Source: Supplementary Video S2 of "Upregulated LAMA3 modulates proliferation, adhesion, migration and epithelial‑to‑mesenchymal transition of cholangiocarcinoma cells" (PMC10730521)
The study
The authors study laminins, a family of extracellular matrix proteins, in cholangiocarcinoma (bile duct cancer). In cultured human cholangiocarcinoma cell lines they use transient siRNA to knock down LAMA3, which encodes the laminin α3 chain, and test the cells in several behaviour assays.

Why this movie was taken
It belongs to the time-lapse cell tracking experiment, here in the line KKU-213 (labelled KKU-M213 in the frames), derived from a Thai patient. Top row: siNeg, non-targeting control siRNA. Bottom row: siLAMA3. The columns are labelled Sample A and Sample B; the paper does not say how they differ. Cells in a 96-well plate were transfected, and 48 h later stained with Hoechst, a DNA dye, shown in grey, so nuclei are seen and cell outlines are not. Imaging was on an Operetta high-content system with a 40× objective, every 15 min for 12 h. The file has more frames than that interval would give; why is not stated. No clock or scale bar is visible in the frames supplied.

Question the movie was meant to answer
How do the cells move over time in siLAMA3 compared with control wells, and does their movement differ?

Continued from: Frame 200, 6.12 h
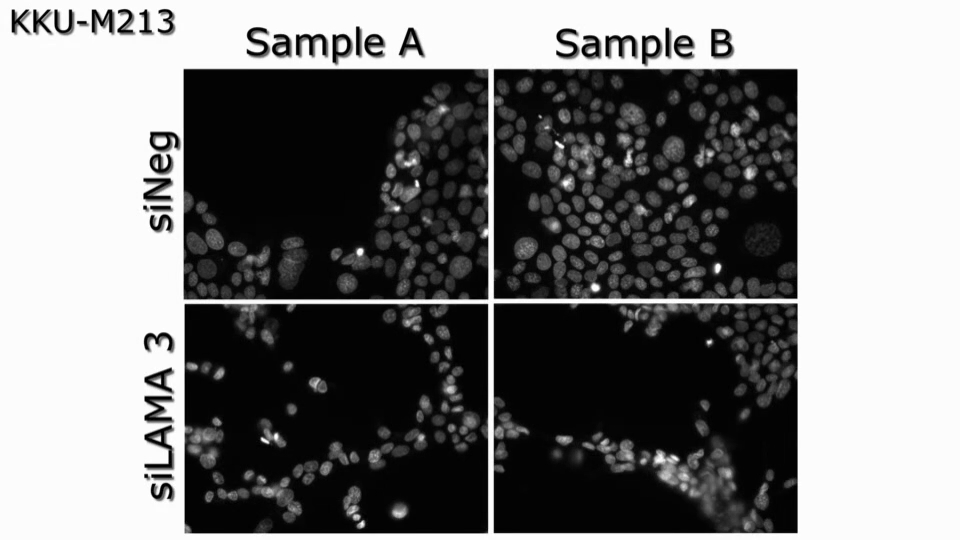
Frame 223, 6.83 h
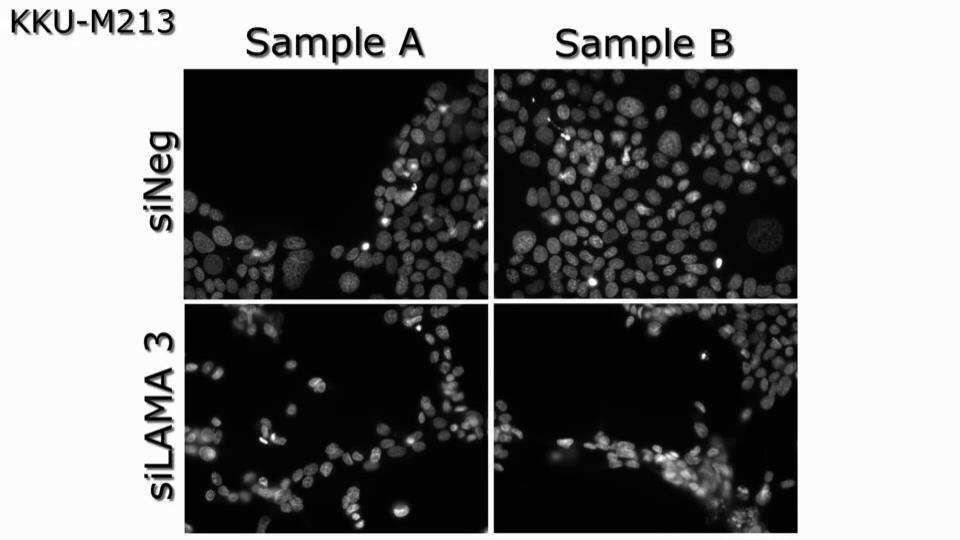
Cells are probably still breaking down in both conditions. In control Sample B, the bright bar first split into joined lumps, then drew into a short beaded cluster, with a dotted thread still trailing toward the dim nucleus. It never resolved into two matching daughter sets, so my turning-plate reading now looks less likely than apoptotic chromatin or a bridge left by failed division. In control Sample A, a dense fragment beside a large nucleus curled into a crescent, and compact bright bodies remain at the margin's free edge; neighbours may be pushing out dead cells.

In siLAMA3 Sample B, the contracting group compacted further. Beyond it, where the giant dim nucleus had slid and blurred, a patch of many small bright granules now lies, so that nucleus is probably fragmenting, although a clump of small shed cells could look similar. The bright body in the large gap drifted away from the sheet, as a loosely held, condensed cell might. The siLAMA3 Sample A strand held its shape. This group motion makes siLAMA3 Sample B nuclei step as far as those in control Sample B, so movement does not separate the conditions here.

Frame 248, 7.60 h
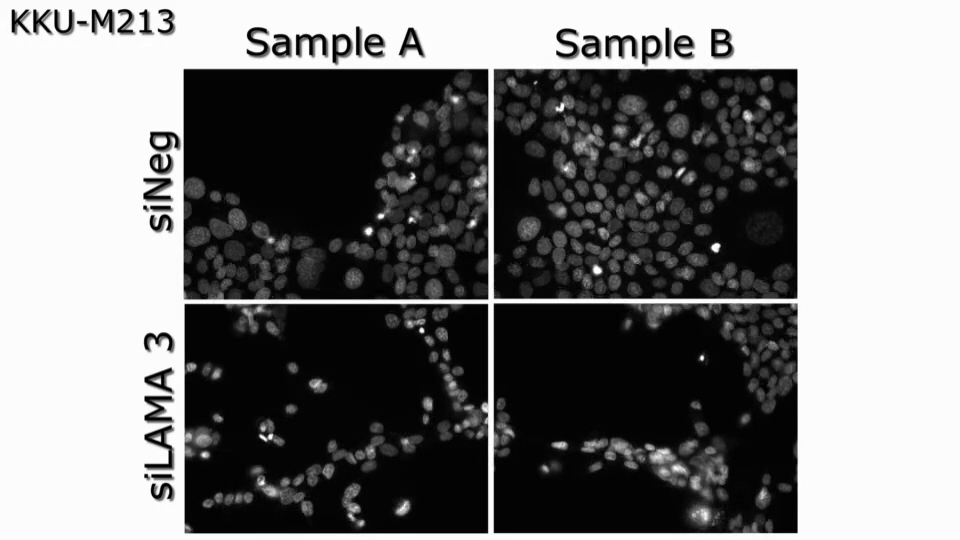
Cell remains are probably being gathered at the edge of the siLAMA3 Sample B group. The granular patch scattered into fine specks, and a bright, blurred ball then formed beside the group and stayed, with specks still around it. Fragmented chromatin collecting in a rounded-up or detached body above the focal plane fits this best, although living cells heaped out of focus could contribute. The group itself is easing away and rounding up. The condensed body in the large gap barely moved, so my loosely held reading is weaker.

In control Sample B, one oval nucleus between two ordinary neighbours narrowed and brightened into a thin bar. Both neighbours kept interphase texture, so this is a squeezed or condensing nucleus, not a division. The beaded body nearby became a smooth bar, then lobed and angular, without forming daughters; failed mitosis and death both remain possible.

In control Sample A, the left sheet's edge advanced about a nuclear width into the gap, so respreading coexists with death. A new three-part bright figure inside the neighbouring sheet is either fragmentation or multipolar mitosis. SiLAMA3 Sample A cells still form files and move least: nuclei there step about 0.12 of a nuclear width per quarter hour, against roughly 0.3 in the control fields and 0.2 in siLAMA3 Sample B.

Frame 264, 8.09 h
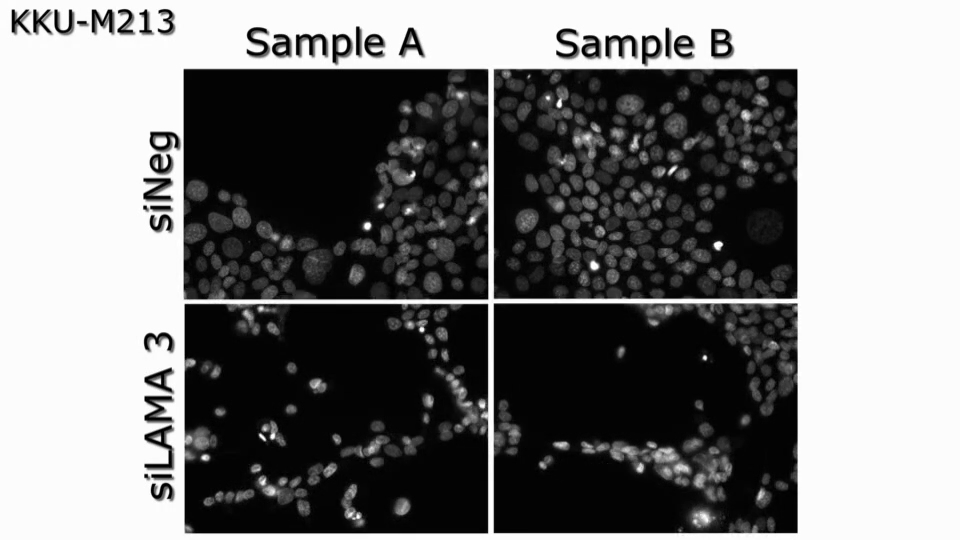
A single cell has broken away from its group in siLAMA3 Sample B. The nucleus beside the upper cluster moved into the large gap in two steps, the second much longer, ending about two of its own lengths away, while the cluster hardly moved. Independent crawling is possible, but the lengthening step would also fit a cell pulled by a thin tether, which Hoechst cannot show. One cell cannot show a LAMA3 effect. In the lower group, nuclei became easier to distinguish and the bright ball stayed beside them with specks around it, so contraction may be easing while dead material lingers.

In control Sample B, the hooked bright figure near the upper edge split into unequal pieces, favouring chromatin fragmentation. The thin bright nucleus in the sheet's interior stays condensed between two ordinary neighbours. In control Sample A, the three-part figure dimmed while a crescent persisted beside a larger nucleus, so death remains likelier than division there.

In siLAMA3 Sample A, the bright nucleus in the lower gap rounded and dimmed without dividing, as it did earlier.

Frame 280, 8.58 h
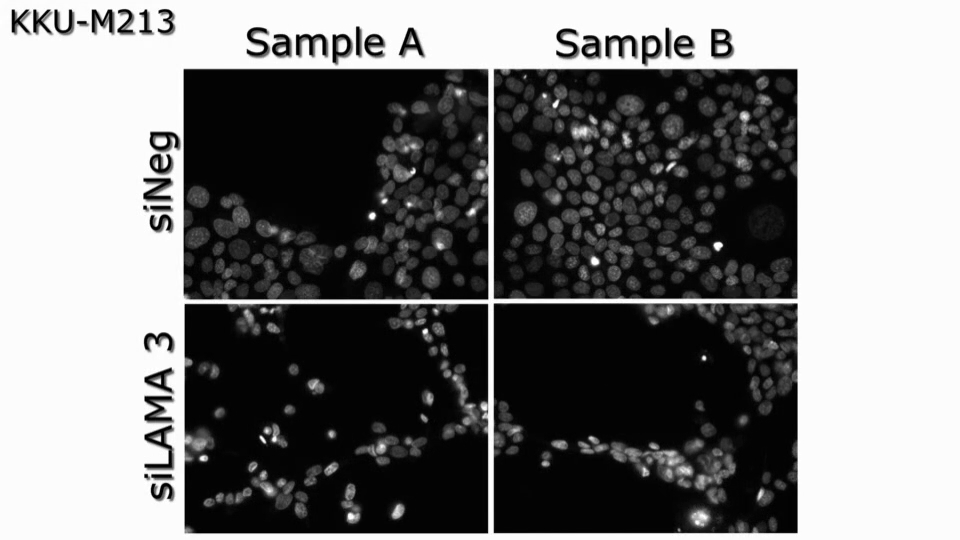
The separated cell in siLAMA3 Sample B has probably been reeled in to the strand. Its nucleus moved further across the gap by nearly two of its own lengths, then left the gap in the last step, when one extra nucleus of similar size and brightness appeared on the strand's free part, about five lengths away. Steps that lengthen as the cell nears the strand fit recoil along a thin process better than my earlier alternative of crawling; detachment with a chance match is not excluded. The lower group barely travelled, and its bright ball persists, consistent with contraction having paused.

In siLAMA3 Sample A, nuclei in the short lower file drew together, while the bright one beside them narrowed and brightened without dividing, as if that cell keeps changing shape or tilt. The condensed pair still persists.

In control Sample A, the crescent persists beside its large nucleus, and deeper in the sheet a bright cap appeared on another oversized nucleus, either chromatin condensing or a dying neighbour lying against it. Control Sample B's thin bright nucleus has not changed. One cell's journey does not establish altered adhesion after LAMA3 knockdown.

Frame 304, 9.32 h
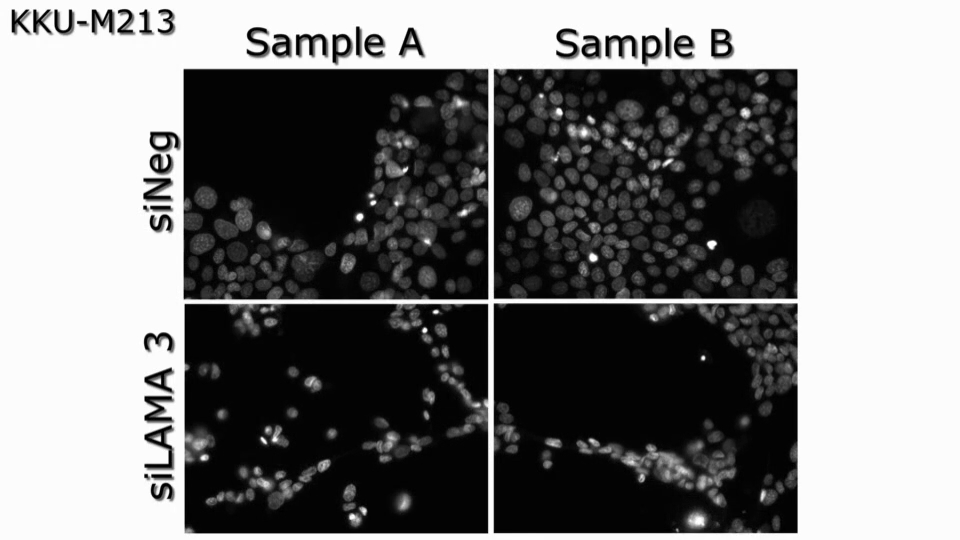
The cells in siLAMA3 Sample A are being drawn into tighter strands, while the isolated cells around them barely move. The nuclei of the lower file closed into a slanting chain, and those that had lain below the file left their place by about 9.1 h, probably pulled in. A faint thread toward the middle cluster hints at a connecting cell process, though Hoechst does not label cytoplasm reliably. Tension through cell contacts explains this better than independent crawling. The gap's bright nucleus rounded and blurred again, so that cell is probably lifting or tilting repeatedly.

In control Sample A, the right-hand sheet's margin moved into the gap by up to a nuclear width, carrying its compact dead-looking bodies along. The left sheet mostly stayed still, so a field shift cannot explain this.

In siLAMA3 Sample B, the lower group's core blurred into a brighter pile, suggesting renewed compaction. Control Sample B's thin bright nucleus stays condensed between its neighbours, as a squeezed or dying nucleus would. Movement now looks more sheet-like in the control, but starting density confounds that comparison.

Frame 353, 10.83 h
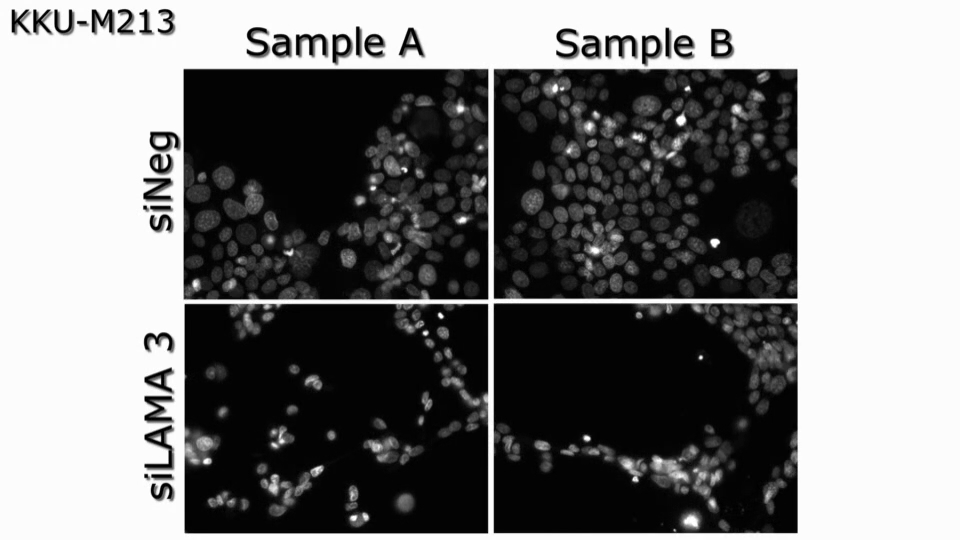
A dying cell in control Sample B is probably being squeezed out by its neighbours. The dense body low in the sheet at first sat among evenly spaced oval nuclei. From about 10.1 h nearby nuclei curved and elongated around it, and by the end they overlap in a tight rosette as the body loses its compact shape. In other epithelia, neighbours assemble actomyosin around an apoptotic cell and push it from the layer; actin is unseen here, so local contraction alone is possible.

In siLAMA3 Sample A, the lower chain separated late: a few end nuclei now stand apart while the rest bunched together, suggesting that tension broke the strand. In siLAMA3 Sample B, the lower pile loosened into distinguishable nuclei, so the renewed compaction I suggested did not last.

In control Sample A, the left sheet advanced about a nuclear width into the gap, while the right margin largely stalled. Strand breakage versus sheet advance widens the contrast, but density still confounds it.

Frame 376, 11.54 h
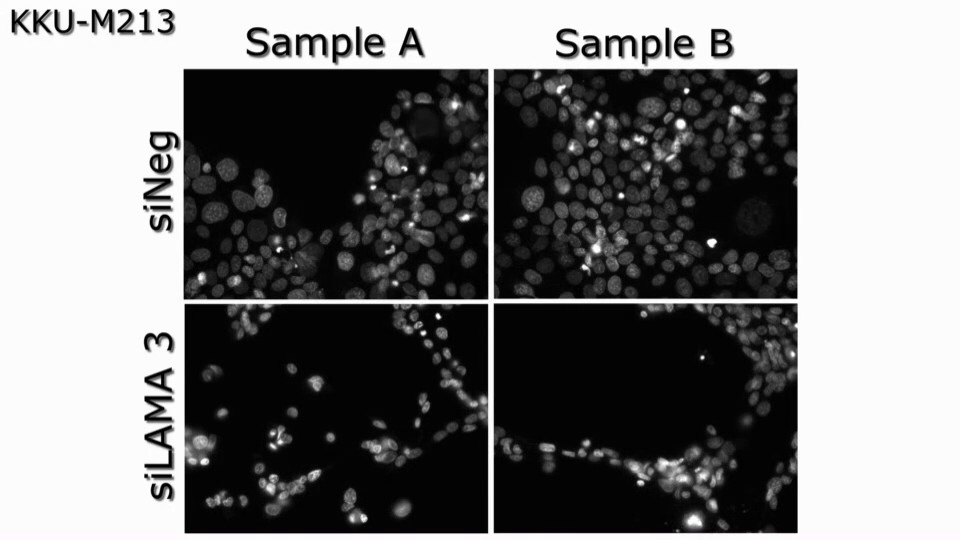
Dying cells are shedding chromatin fragments while the living layer around them stays intact. In control Sample A, the hooked bright body beside the large dim nucleus broke into pieces by about 11.1 h and then into scattered specks. Apoptotic nuclear breakdown fits better than division, because no daughter pair formed. The left sheet meanwhile crept toward the gap by less than a nuclear width, keeping its order. In control Sample B, the body inside the rosette is still there and looks compact again, so the extrusion I suggested is incomplete at best. A new dense spot appeared late in the sheet above it, probably another condensing nucleus.

In siLAMA3 Sample B, the lower group drew slightly away from the strand and brightened at its core, so its contraction comes and goes. In siLAMA3 Sample A, isolated cells turned or changed shape but barely travelled. The control still tends toward sheet advance and the knockdown toward clumps and strands, but these few fields, with unequal starting density, cannot assign that contrast to LAMA3 loss.

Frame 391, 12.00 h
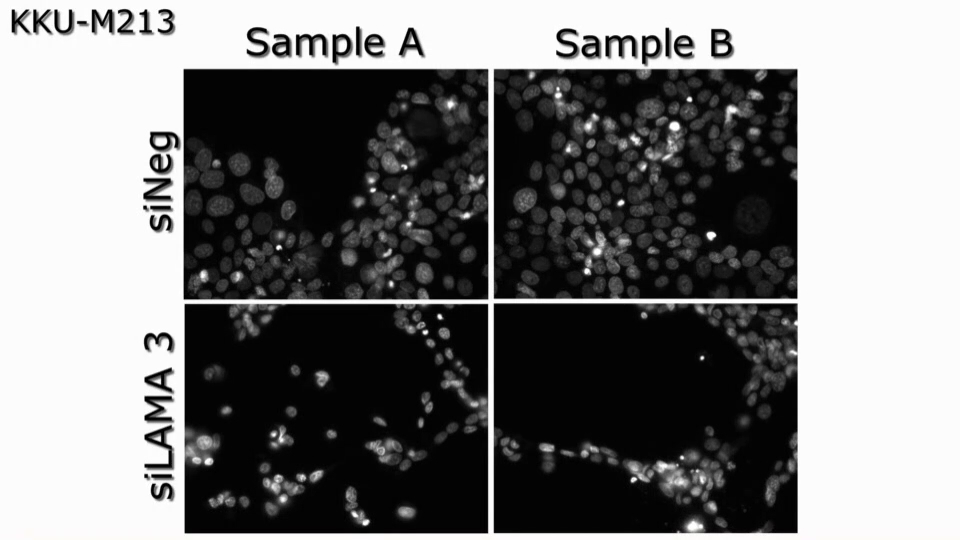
Living control cells keep creeping as a sheet while the knockdown cells mostly hold their clumps and strands. In control Sample A, the left sheet's leading nuclei moved toward the gap in two small steps, by about half a nuclear width and in the same order, while the right margin barely moved. Coupled crawling or respreading explains this better than a field shift. In control Sample B, nuclei on one side of the sheet also drifted together, and the rosette still holds its dense body, so extrusion is not completed here.

In siLAMA3 Sample A, the lower chain loosened slightly and isolated cells shifted only a little. In siLAMA3 Sample B, the strand held and its neighbouring group changed little. Nuclei typically stepped about 0.2 of a nuclear width per quarter hour in the control fields and about 0.14 in the siLAMA3 fields.

Over 12 h, both conditions retracted, and condensed or fragmented nuclei were seen in both. The siLAMA3 fields ended with open space that had not refilled, while control Sample A's gap had narrowed. Shorter steps with clumping and strand breakage would fit weakened matrix grip, but unequal density, two fields per condition and unmeasured α3 protein leave that a hypothesis; replicate wells would be needed.

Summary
These bile duct cancer cells move under a balance between grip on matrix, which spreads cells, and actomyosin tension carried through junctions, which gathers them. Neither force is labelled, so I infer both from nuclei. At 0 h every field held mostly separate oval nuclei, with mitoses in both conditions. By 2.43 h groups had retracted: control Sample A formed a clump, while both siLAMA3 fields opened into gaps bordered by files, siLAMA3 Sample B's area more than a nuclear width from any nucleus rising from 2% to 27%. Then the conditions parted. Control Sample A's clump merged into the neighbouring sheet and relaxed by 5.14 h; its open area peaked near 44% at about 6 h and fell to 28% as the left sheet advanced. Control Sample B stayed almost continuous. The siLAMA3 fields kept opening, to 53% (B) and 40% (A), without refilling; Sample B's lower group compacted and loosened by turns, and Sample A's files, present from about 2 h, broke into clumps late. Condensed or fragmented nuclei appeared in both conditions, and few divisions finished.

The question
In these fields, yes. After the shared shift of the first 0.75 h, nuclei typically stepped 0.30 and 0.25 of a nuclear width per quarter hour in control Samples A and B, against 0.16 and 0.20 in siLAMA3 A and B. Removing each field's shared motion leaves the order but shrinks the gap (0.26 and 0.19 against 0.14 and 0.17), so part of it is collective sheet drift. The type of movement differs too: control cells re-spread as sheets or held a layer, while siLAMA3 cells retracted into strands and clumps and isolated ones barely travelled late. Slower, less productive migration after knockdown is therefore supported, but not its cause: fields are two per condition, density and geometry differ, and α3 protein is unmeasured. In the paper's other line, HuCCA-1, the same measurement shows no slowing, yet both siLAMA3 fields also thinned, from about 15% to 35–41% open. Laminin-332 can anchor cells or aid motility (PMC3341393), so either direction is plausible.

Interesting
1. SiLAMA3 fields start well covered yet lose layer: Sample B goes from nearly closed to half empty, with stretched files, rupture and piling, and both HuCCA-1 siLAMA3 fields also open. Weak grip may let tension win. Nuclear shrinkage does not discriminate, since median area falls by about a fifth in control Sample A as well as after siLAMA3. Moderate confidence in the opening, low in cause. Match starting density, image focal adhesions and rescue with siRNA-resistant LAMA3 or added laminin-332.

2. Of about eight plates in control Sample B at 0 h, only one plainly split into two sets; others turned into single ragged nuclei, and control Sample A's plate pulled into unequal lobes and rejoined. SiLAMA3 Sample A's paired bars stayed condensed for most of the movie. Mitosis is probably failing in both conditions. Strong illumination prolongs mitosis in other human cells (PMC10620154), so Hoechst plus light is a candidate. High confidence in failure, low in cause. Compare unilluminated wells and a fluorescent histone; far-red SiR-DNA can itself cause anaphase bridges (PMC10509460).

3. Giant, dim, speckled nuclei have opposite fates. One stayed in control Sample B's gap from about 0.2 h to the end. Another, in siLAMA3 Sample B from about 2.4 h, was tethered to the contracting group, slid with it near 6 h, and gave way to granules and then a bright ball. These may be polyploid, very flat cells that resist or fail under neighbours' pull. High confidence in size, low in ploidy. Test by integrated DNA content, chromosome FISH and caspase imaging.

